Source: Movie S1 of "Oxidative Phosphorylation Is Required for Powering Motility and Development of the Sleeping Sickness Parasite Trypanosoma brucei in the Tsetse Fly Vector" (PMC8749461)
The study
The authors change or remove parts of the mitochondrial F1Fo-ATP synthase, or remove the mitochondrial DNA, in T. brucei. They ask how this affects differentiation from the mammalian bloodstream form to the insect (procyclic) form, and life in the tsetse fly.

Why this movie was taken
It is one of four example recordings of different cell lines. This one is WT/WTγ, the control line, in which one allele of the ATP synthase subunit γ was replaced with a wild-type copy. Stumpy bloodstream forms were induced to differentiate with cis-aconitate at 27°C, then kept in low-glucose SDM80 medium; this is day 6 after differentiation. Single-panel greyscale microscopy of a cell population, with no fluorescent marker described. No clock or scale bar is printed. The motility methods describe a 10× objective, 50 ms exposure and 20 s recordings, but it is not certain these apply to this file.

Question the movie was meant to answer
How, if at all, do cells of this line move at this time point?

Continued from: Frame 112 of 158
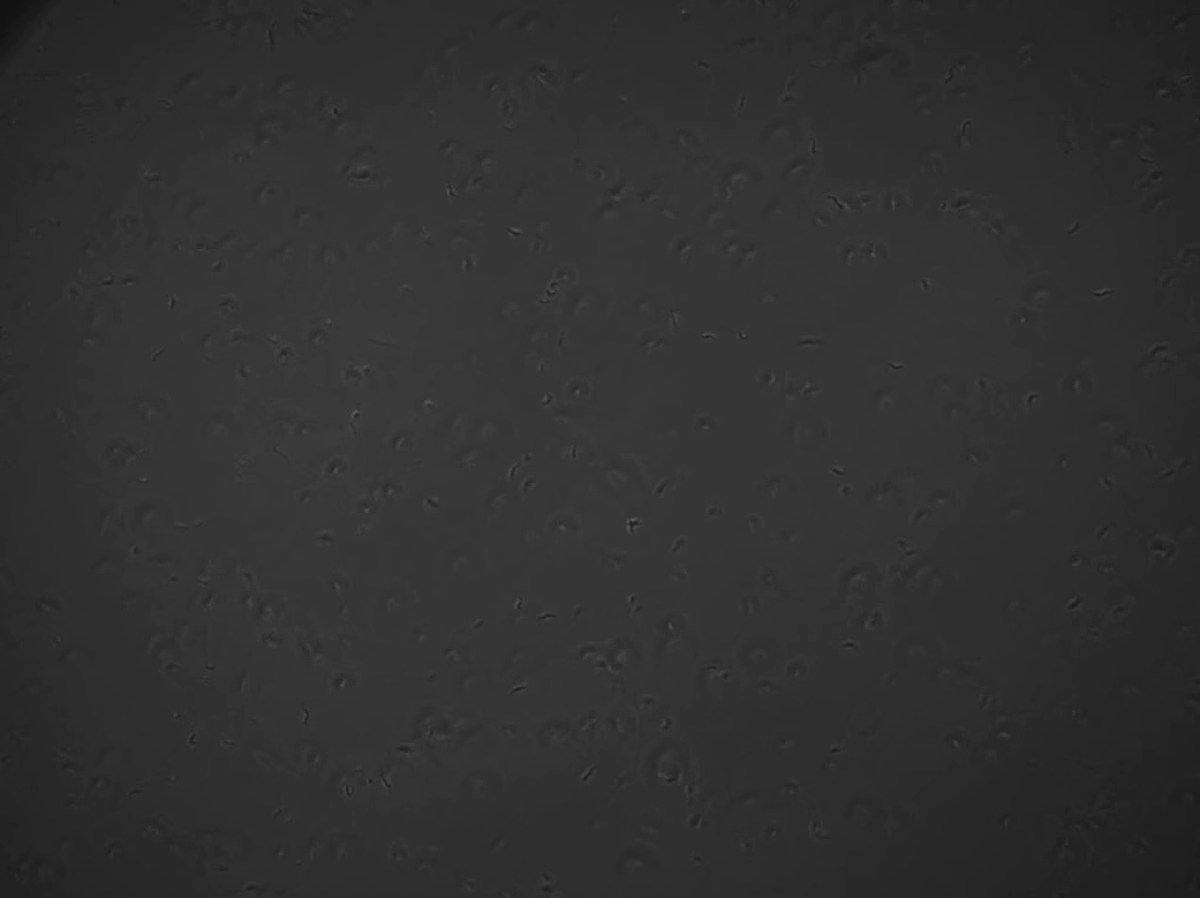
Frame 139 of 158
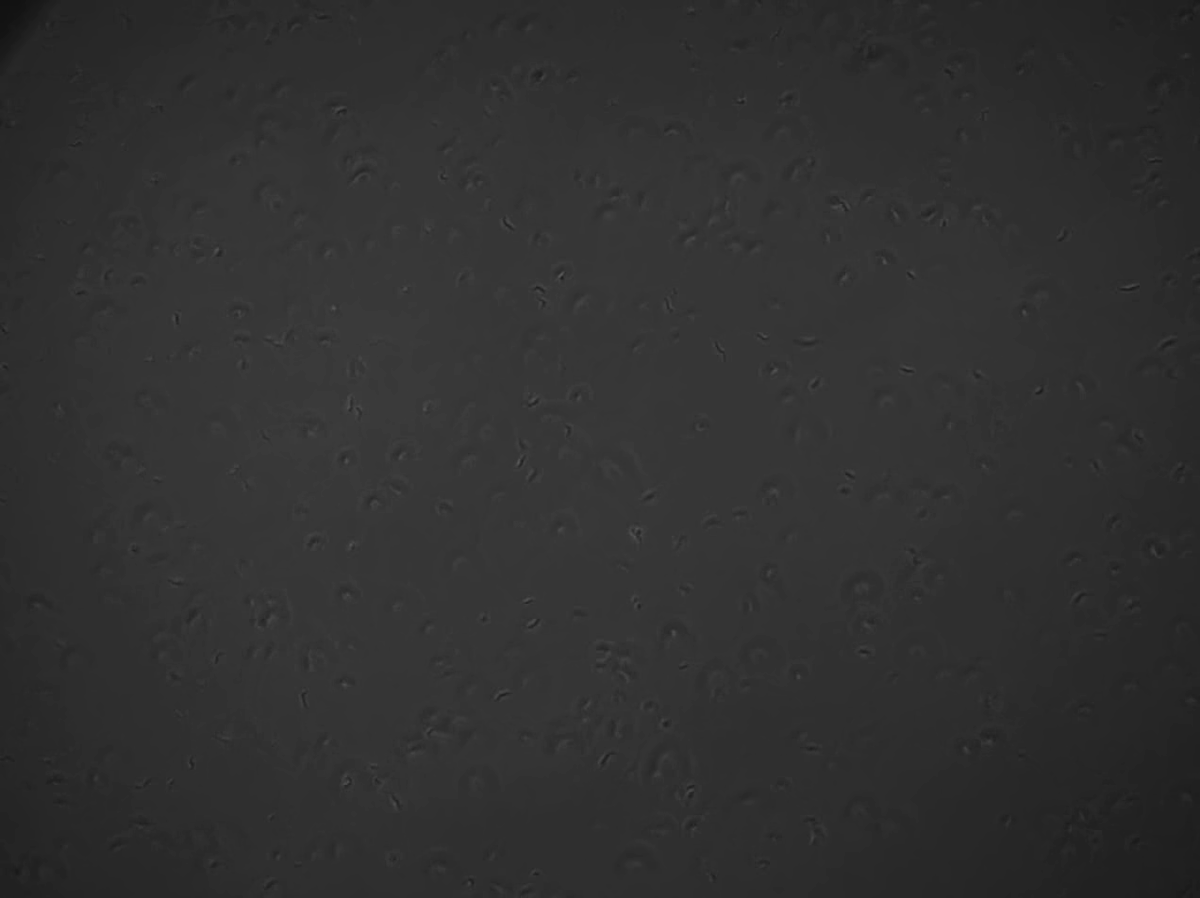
The trypanosomes are still swimming late in the recording, at the same pace as before, so the control population has sustained flagellar activity without a visible decline. Most travelling cells hold their headings, while numerous blurred, ringed ones keep their places. Those steady ones lie at another depth and may be cells resting on a surface, inactive cells or debris; their bending cannot be judged, so the fraction of swimmers remains uncertain.

Active cells around the small cluster below the three-armed form continue to switch between hooks and straighter rods in the latest frames. They gain little over those few frames, but over the whole interval the clearest of them have each advanced by roughly half to more than one body length. This fits continued dynein-driven beating with slow net thrust. The cluster itself has rearranged into several compact cells, so its members are not rigidly bound.

The three-armed form has moved by about another half body length and remains unseparated, with no progress toward division. The slender rod has crept slightly farther along its axis and is arched again, so weak bending is more likely than complete rigidity.

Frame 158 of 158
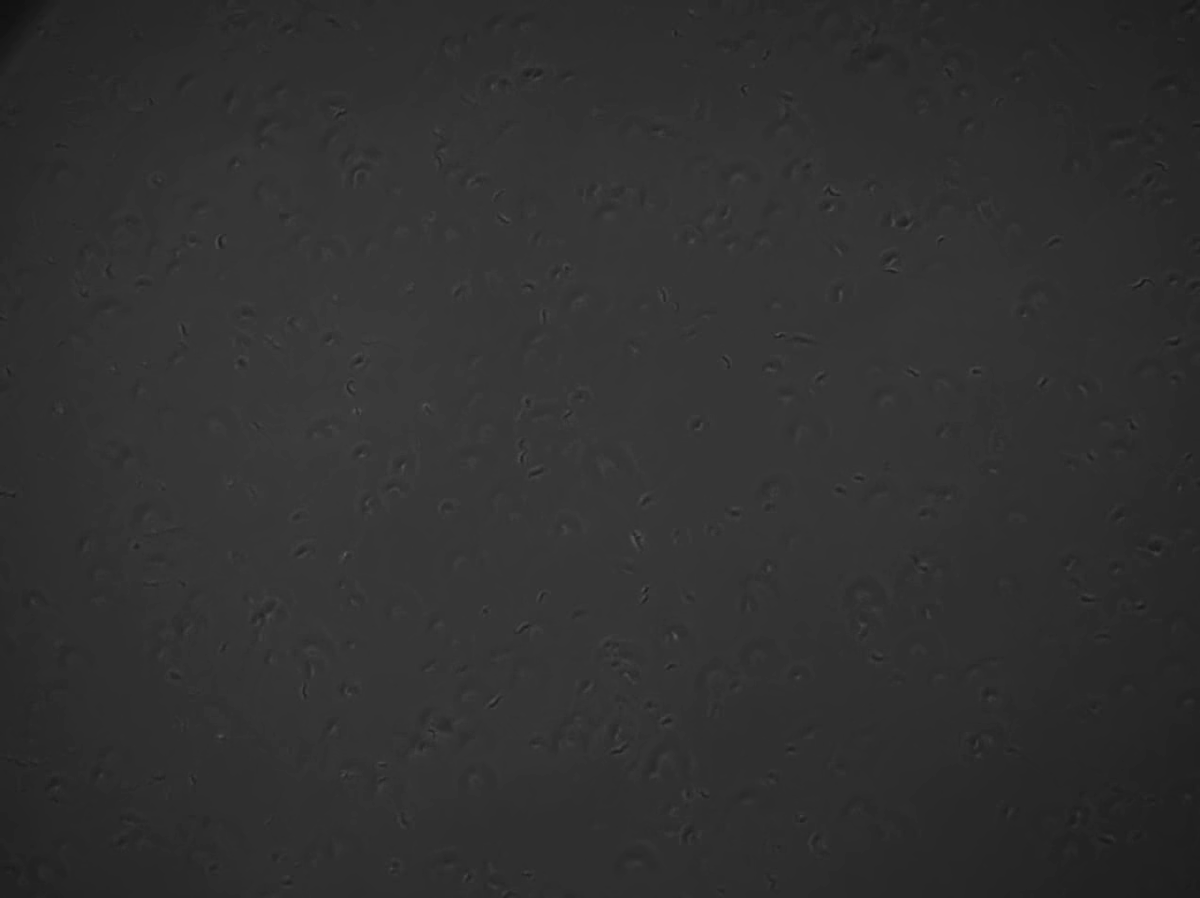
The trypanosomes are still swimming as the recording ends, so this control population has kept its flagellar dynein supplied with usable ATP throughout. Travelling cells mostly continue on their earlier headings, without a direction common to the population, while many blurred objects hold position. The displacement is smaller than over the previous intervals mainly because this interval is shorter.

Bending still accompanies travel. Over the latest frames, one cell to the side of the loose central group kinks from a nearly straight rod into a C, and another below it passes from an arch through a kink to a straighter form. Both appear almost stationary over those few frames, yet each has advanced by half a body length or more since the last time point. A minority of sharp cells still make no clear progress, perhaps through beat reversals or surface contact, and a short rod nearby barely changes.

The three-armed form narrows and reopens its arms and creeps a little farther but never separates, so division remains unproven. The movie therefore shows sustained, mostly directional slow swimming among the sharp cells on day 6, with some tumbling or wriggling cells. It cannot give the motile fraction of the whole population, or show whether the ATP came from the synthase or from substrate-level phosphorylation.

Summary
Each trypanosome moves by one flagellum attached along its body: dynein in the axoneme hydrolyses ATP, and the resulting waves bend the whole cell. No clock is shown, so times are frame numbers. From frames 1 to 4, cells switched between hooks, waves and rods almost in place, each out of step with its neighbours. Over longer intervals the same kind of bending proved to accompany travel. By frame 31 many sharp cells had advanced along nearly straight paths, and they kept their headings through frames 58, 84, 112, 139 and 158. Sharp cells that could be followed typically moved about half a body length in each interval of roughly 27 frames, with no slowdown. Usable ATP therefore lasted throughout, from a source the movie cannot identify.

The swimmers' directions differed from cell to cell and most blurred objects stayed fixed, so bulk flow does not explain the travel. Some of those fixed objects may be debris, not resting cells. A minority of sharp cells bent without net progress. The three-armed form crept by one to two body lengths in all, and the slender rod by about one of its own, while bending weakly.

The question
Yes, WT/WTγ cells are motile on day 6. They bend actively, without coordination between neighbours, and most sharp cells that can be followed swim slowly and persistently. About a quarter of those followed covered less than one body length per 100 frames. The cell arched in frame 3 advanced about five body lengths by frame 158. Another, bending beside the loose row at frame 58 and below the three-armed form at frame 112, also covered about five; over a few frames it looked stationary.

The movie answers whether and how they move clearly, but only partly in quantitative terms. Focus loss prevents a motile fraction, and missing time and length scales prevent an absolute speed. The beat may also be faster than the frame rate, so successive shapes need not be successive stages of one beat. Alone, the movie cannot show that motility depends on the ATP synthase or that differentiation is complete. The paper's recording of L262P/L262Pγ also contains swimmers, so their presence alone does not distinguish the lines.

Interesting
First, persistent swimmers and cells that bend in place coexist. In other work, wild-type trypanosomes swim persistently by tip-to-base beating and tumble when the beat reverses [PMC9536576], and most trajectories switch between the two modes [PMC3358310]. Reversals or surface contact could explain the stationary minority here. I am confident of the difference, not its cause. High-speed imaging of a labelled flagellum, with chamber surfaces varied, would test this.

Second, the three-armed form turned through roughly 120 degrees in one sense between frames 31 and 84, then crept while opening and closing its arms, without separating. It could be a dividing cell whose two flagella pull unequally, or touching cells. I am confident of the turning and reversible shape change, but unsure of its identity. DNA and flagellar staining with longer imaging would decide.

Third, the slender rod crept along its axis with weak bends, including a clear kink between frames 84 and 112. Low-amplitude beating probably drives it, though local drift could contribute; my confidence is moderate. Tracking beside passive beads, with high-magnification flagellar imaging and a membrane-potential dye, could separate the two and show whether its mitochondrion is energised.

